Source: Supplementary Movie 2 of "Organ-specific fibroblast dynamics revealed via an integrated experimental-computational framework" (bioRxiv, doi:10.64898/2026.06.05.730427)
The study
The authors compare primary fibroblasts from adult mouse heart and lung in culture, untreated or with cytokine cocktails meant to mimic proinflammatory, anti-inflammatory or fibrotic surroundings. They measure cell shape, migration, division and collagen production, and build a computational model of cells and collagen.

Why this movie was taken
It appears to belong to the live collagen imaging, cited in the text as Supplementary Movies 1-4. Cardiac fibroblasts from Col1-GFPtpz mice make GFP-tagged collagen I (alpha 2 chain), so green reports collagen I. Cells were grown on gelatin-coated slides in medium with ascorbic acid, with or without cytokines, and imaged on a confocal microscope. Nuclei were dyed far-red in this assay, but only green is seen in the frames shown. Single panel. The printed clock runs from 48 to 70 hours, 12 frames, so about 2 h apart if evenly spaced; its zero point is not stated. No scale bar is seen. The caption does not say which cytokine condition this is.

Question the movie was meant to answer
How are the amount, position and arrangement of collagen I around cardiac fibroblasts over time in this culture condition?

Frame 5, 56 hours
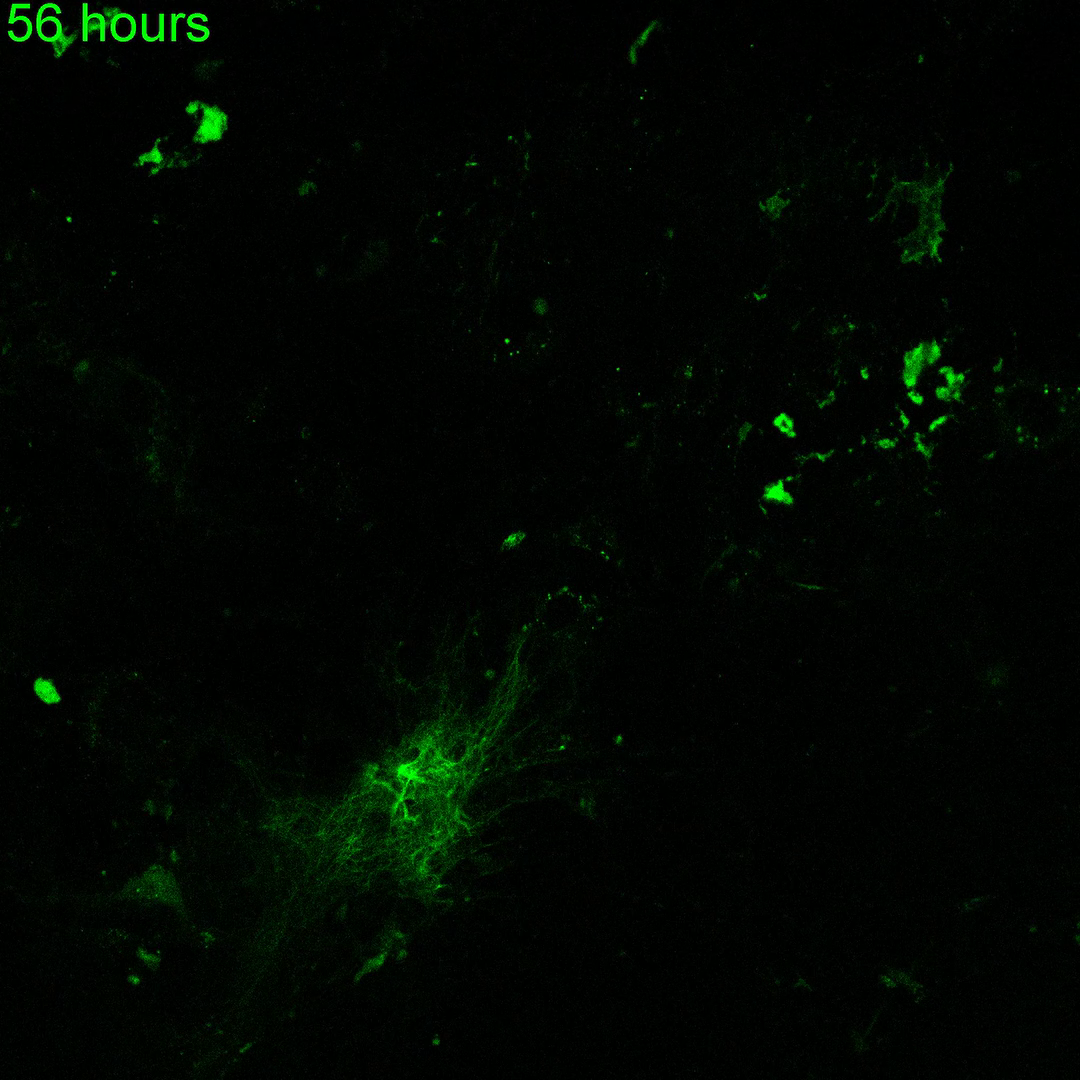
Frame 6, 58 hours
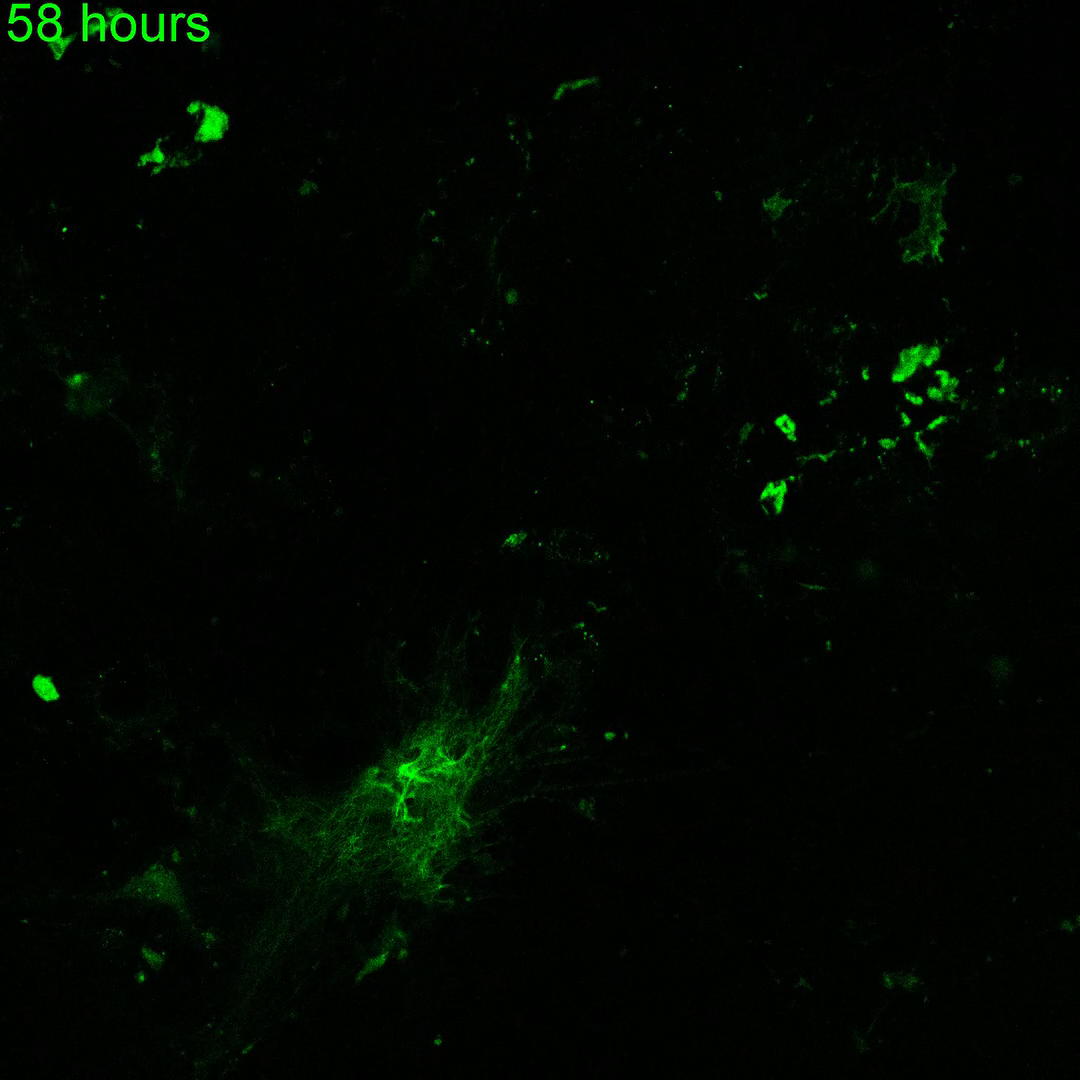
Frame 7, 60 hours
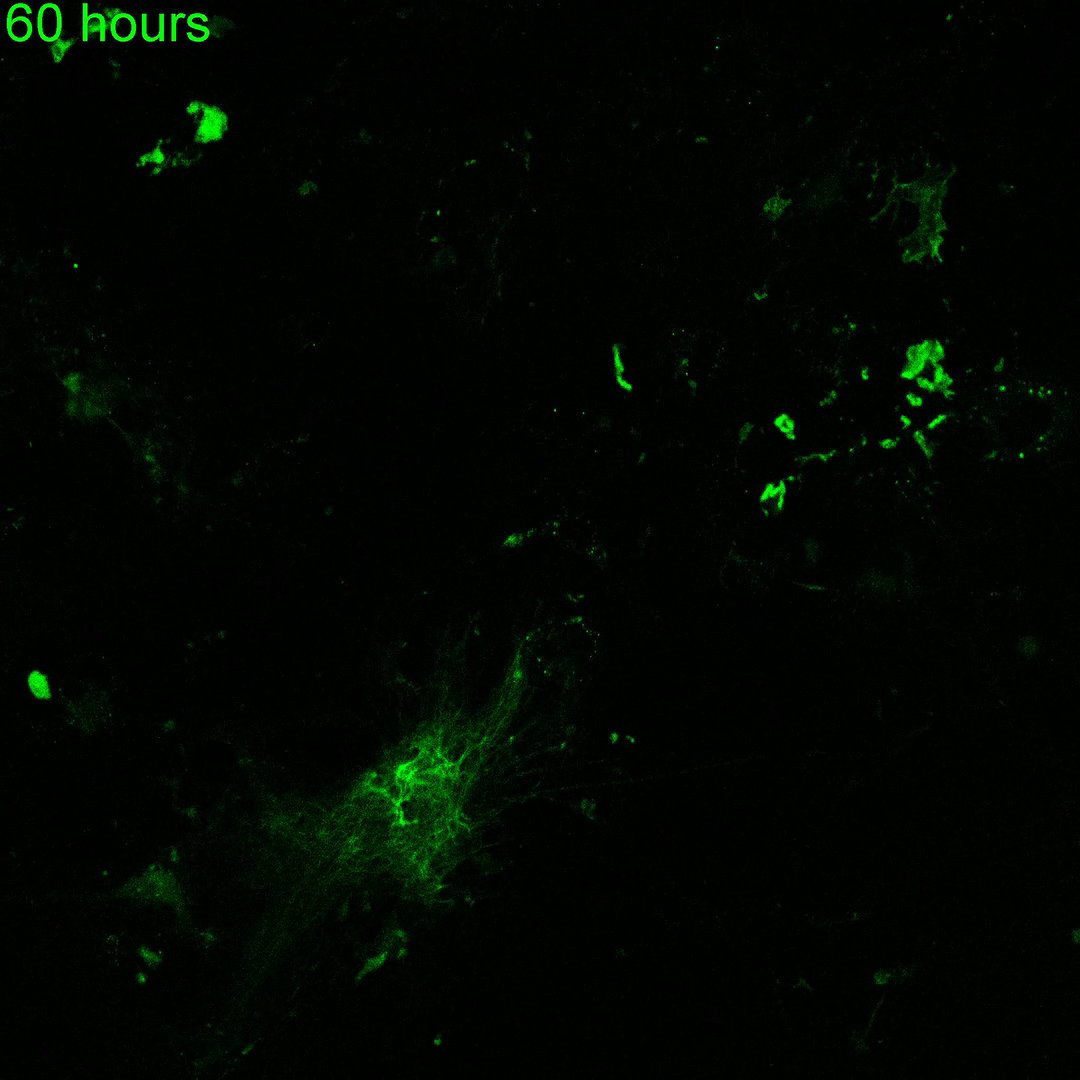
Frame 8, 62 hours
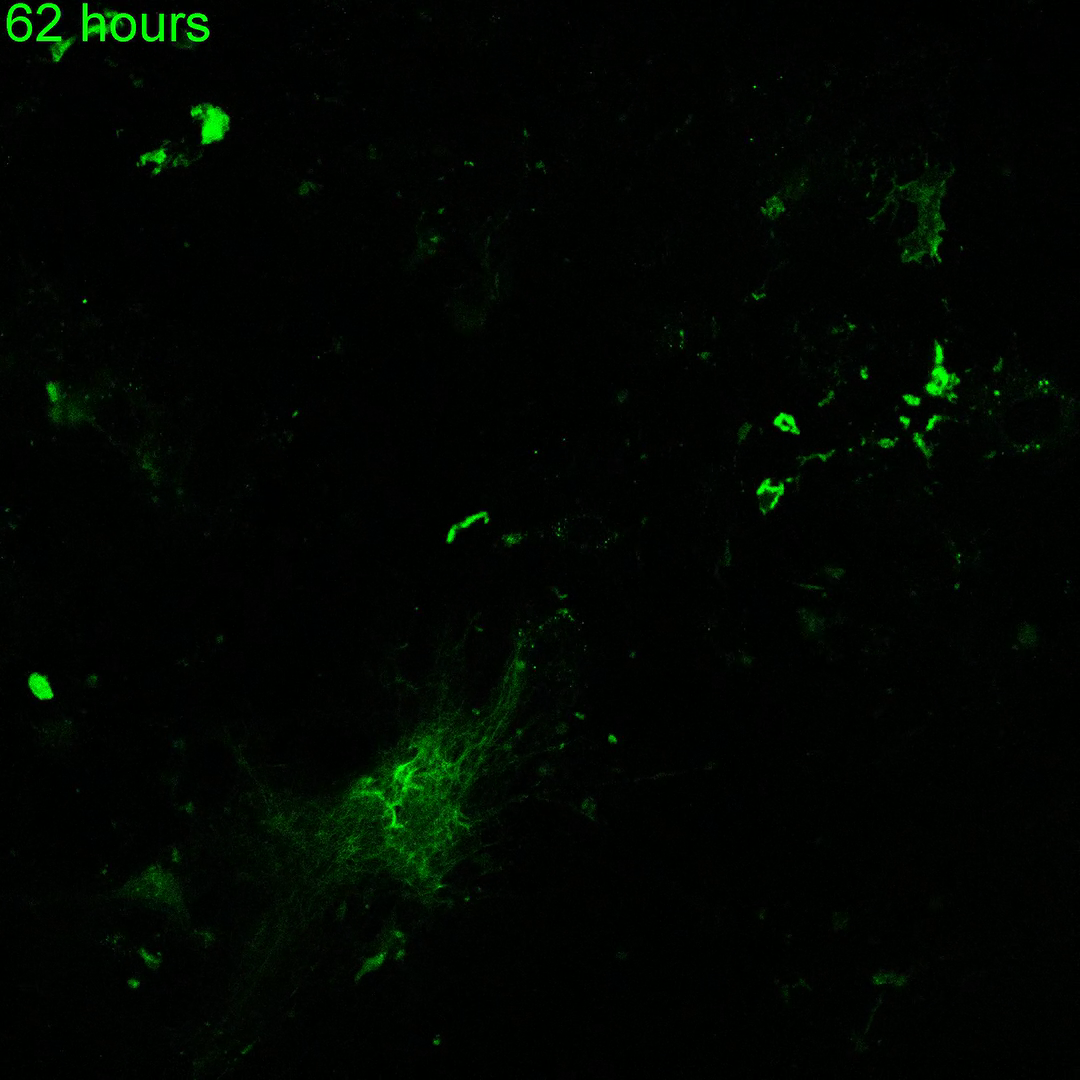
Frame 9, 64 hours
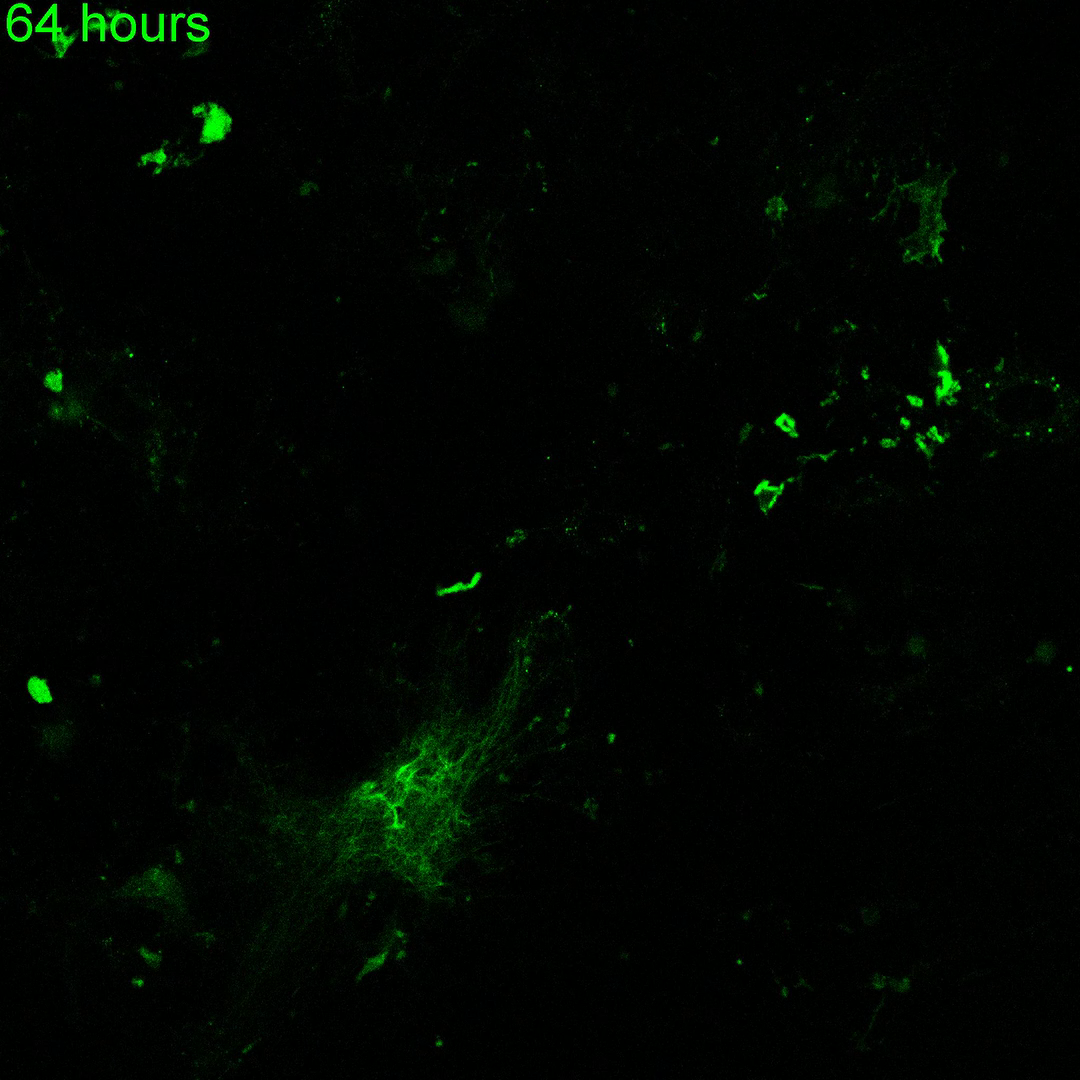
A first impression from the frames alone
A preformed collagen rod probably crosses the field, bends on the way, and stalls and pivots beside the main network. Frames: a bright kinked rod appears at the field edge at 56 h, and a rod of similar size is seen in every later frame. It makes large steps up to 62 h, moves about one length by 64 h, then stays close to the network's tip while it straightens, steepens and pivots. Neighbouring clumps stay put, so stage drift and bulk flow are poor explanations. Inference: a fibroblast may carry assembled collagen over cell-scale distances and lodge it near an existing network, so patchiness could come from moving matrix as well as from local secretion. Stalling next to the network may be coincidence, since there is only one example. A non-collagen fluorescent fibre is also possible.

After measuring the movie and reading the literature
Stiff green rod tumbles across a fibroblast culture
In one of four collagen-reporter movies, a single short, stiff, bent green rod moved about half the width of the picture in 14 hours, turning without changing length, and came to rest beside a collagen patch; no cell is seen carrying it, and nothing shows that it is collagen.

Cardiac fibroblasts carrying a green collagen I reporter leave patchy deposits. Does one bright rod show cells moving finished collagen? What decides that cannot be tested here: no cell or nuclear channel, no stain, frames two hours apart. The carrier and the composition are untested, and this is one event.

The motion is real. The rod is absent in four frames and present in the next eight. It steps 82, 287, 218 and 62 px, then 20, 6 and 9 px, while the field shifts under 2 px. In frames 5-9 its kinked outline superimposes after rotation (0.96-0.99) but not after mirroring (0.79-0.85), and frame 12 matches at 0.92-0.98. Of 144 other elongated object images, none reaches 0.92 (maximum 0.89). Those images were outlined at a higher threshold and include repeats. Frames 10-11 match the frame-7 rod only at 0.85-0.86, within that null, so they are linked by position.

So the first reading needs correcting. The rod does not bend as it crosses; length and straightness hold. A roll is the simplest account of frames 10-11, though brief bending is not excluded. A stiff body that turns, brightens 2.7-fold between 58 and 60 h, moves far and then rests resembles a loose fragment displaced by cells or flow (inferred, about 60%). Against free floating, it stays in the optical section for eight frames.

No carrier is seen in 0 of 8 frames. The background beside the rod is not raised during travel, and the one cell outline near it at 60 h stays behind. Many cells are too dim to see, so this is weak. At a scale inferred from nuclei, the two largest steps equal 22-36 um/h, several times the mean read from Fig. 5f.

In 1 of 3 other movies, Supplementary Movie 1, a clump moves with a visible cell for five frames, keeping its shape. This shows cell-associated movement of a bright body, not of this rod. Its apparent jump at frame 11 is not confirmed: the shape match drops to 0.89 and brightness by 24%. No similar rod appears in the three other movies.

The stop beside the network could be chance: 11-13% of the field is as close, and contact depends on threshold.

The paper does not report this in the text or figures examined. The nearest opened paper, PMC8986538, shows myeloid cells carrying labelled matrix fragments in mice. Fibroblast-driven transport and reshaping are also known (PMC10461395, PMC6759523, PMC12012225). What is left is one unexplained moving rod.

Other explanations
1. Carried across the field by one migrating fibroblast that assembled it: about 20%. For: the cell-associated clump in Supplementary Movie 1. Against: carrier seen in 0 of 8 frames; the two largest steps equal about 22-36 um/h at the inferred scale, against about 31-82 um per 18 h (2-5 um/h) mean nuclear travel read from Fig. 5f. Fig. 5f was imaged after 72 h and individual cells may exceed the mean.
2. Carried by a faster contaminating cell such as a leukocyte: about 10%. For: inferred speed; Methods and Fig. S9 exclude endothelium with CD31 but show no leukocyte marker. Against: no such cell identified.
3. Different rods in different frames: under 5% for f5-f9 and f12; f10-f11 linked by position only.
4. Stage drift, focus or compression as the cause of motion: under 2%.
Remaining about 5%: anything else. Separate question, not part of these shares: collagen or non-collagen debris/autofluorescence. The rod has green with red and blue about 10/255, but only the green channel is in the movie, so this does not decide.

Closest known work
Nearest: PMC8986538 (opened, passages): live imaging in mice, about 90% of myeloid cells migrating from a labelled site carried fragments of labelled matrix; neutrophils transfer preexisting matrix. Same: preformed matrix pieces relocated over long distances. Differs: in vivo, identified carrier cells, labelled matrix; here culture, no carrier, composition unknown. 
PMC10461395 (opened, passages): review of fibroblasts dragging fascia matrix into skin wounds; tissue-scale, not one rod. 
PMC6759523 (opened, passages): GFPtopaz-collagen bone cultures; matrix reshaped by cell motion, nodules move; cites filament motion driven by neighbouring cells. No free rigid rod in the passages read. 
PMC12012225 (opened, passages and one long section): tagged collagen fibrils grow, flex, bundle, straighten, loop under cell forces; no free travelling piece in the passages read.
Left as new: only a single rigid, tumbling green rod with an unknown carrier in a cardiac fibroblast culture.

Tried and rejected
Drift: rejected. Different objects: rejected for f5-f9 and f12 by rotation/mirror test with 144-image null. Bending: rejected for f5-f9, open for f10-f11. Static clump as shape control: failed, 0.68 between f5 and f12. Earlier straight-rod null was 0.78-0.88. 
Hand-over of the Supplementary Movie 1 clump between f10 and f11: came out against. A clump appears about 220 px away while a faint cell ring remains, but shape match falls to 0.89 both mirrored and unmirrored and brightness drops 24% (187,682 to 142,046), so I do not claim it is the same clump or a release. 
Round spot leaving the top edge in f1-f3 as the rod seen end-on: untestable, nothing in the field in f4. Fading of a small clump near the rod's f8 position as an effect of its arrival: rejected, it falls from 38,237 (f1) to 16,967 (f7) beforehand. 
Mobile-object counts include fading and threshold changes, so they are a screen; nearest-neighbour tracks in a check can swap identities.

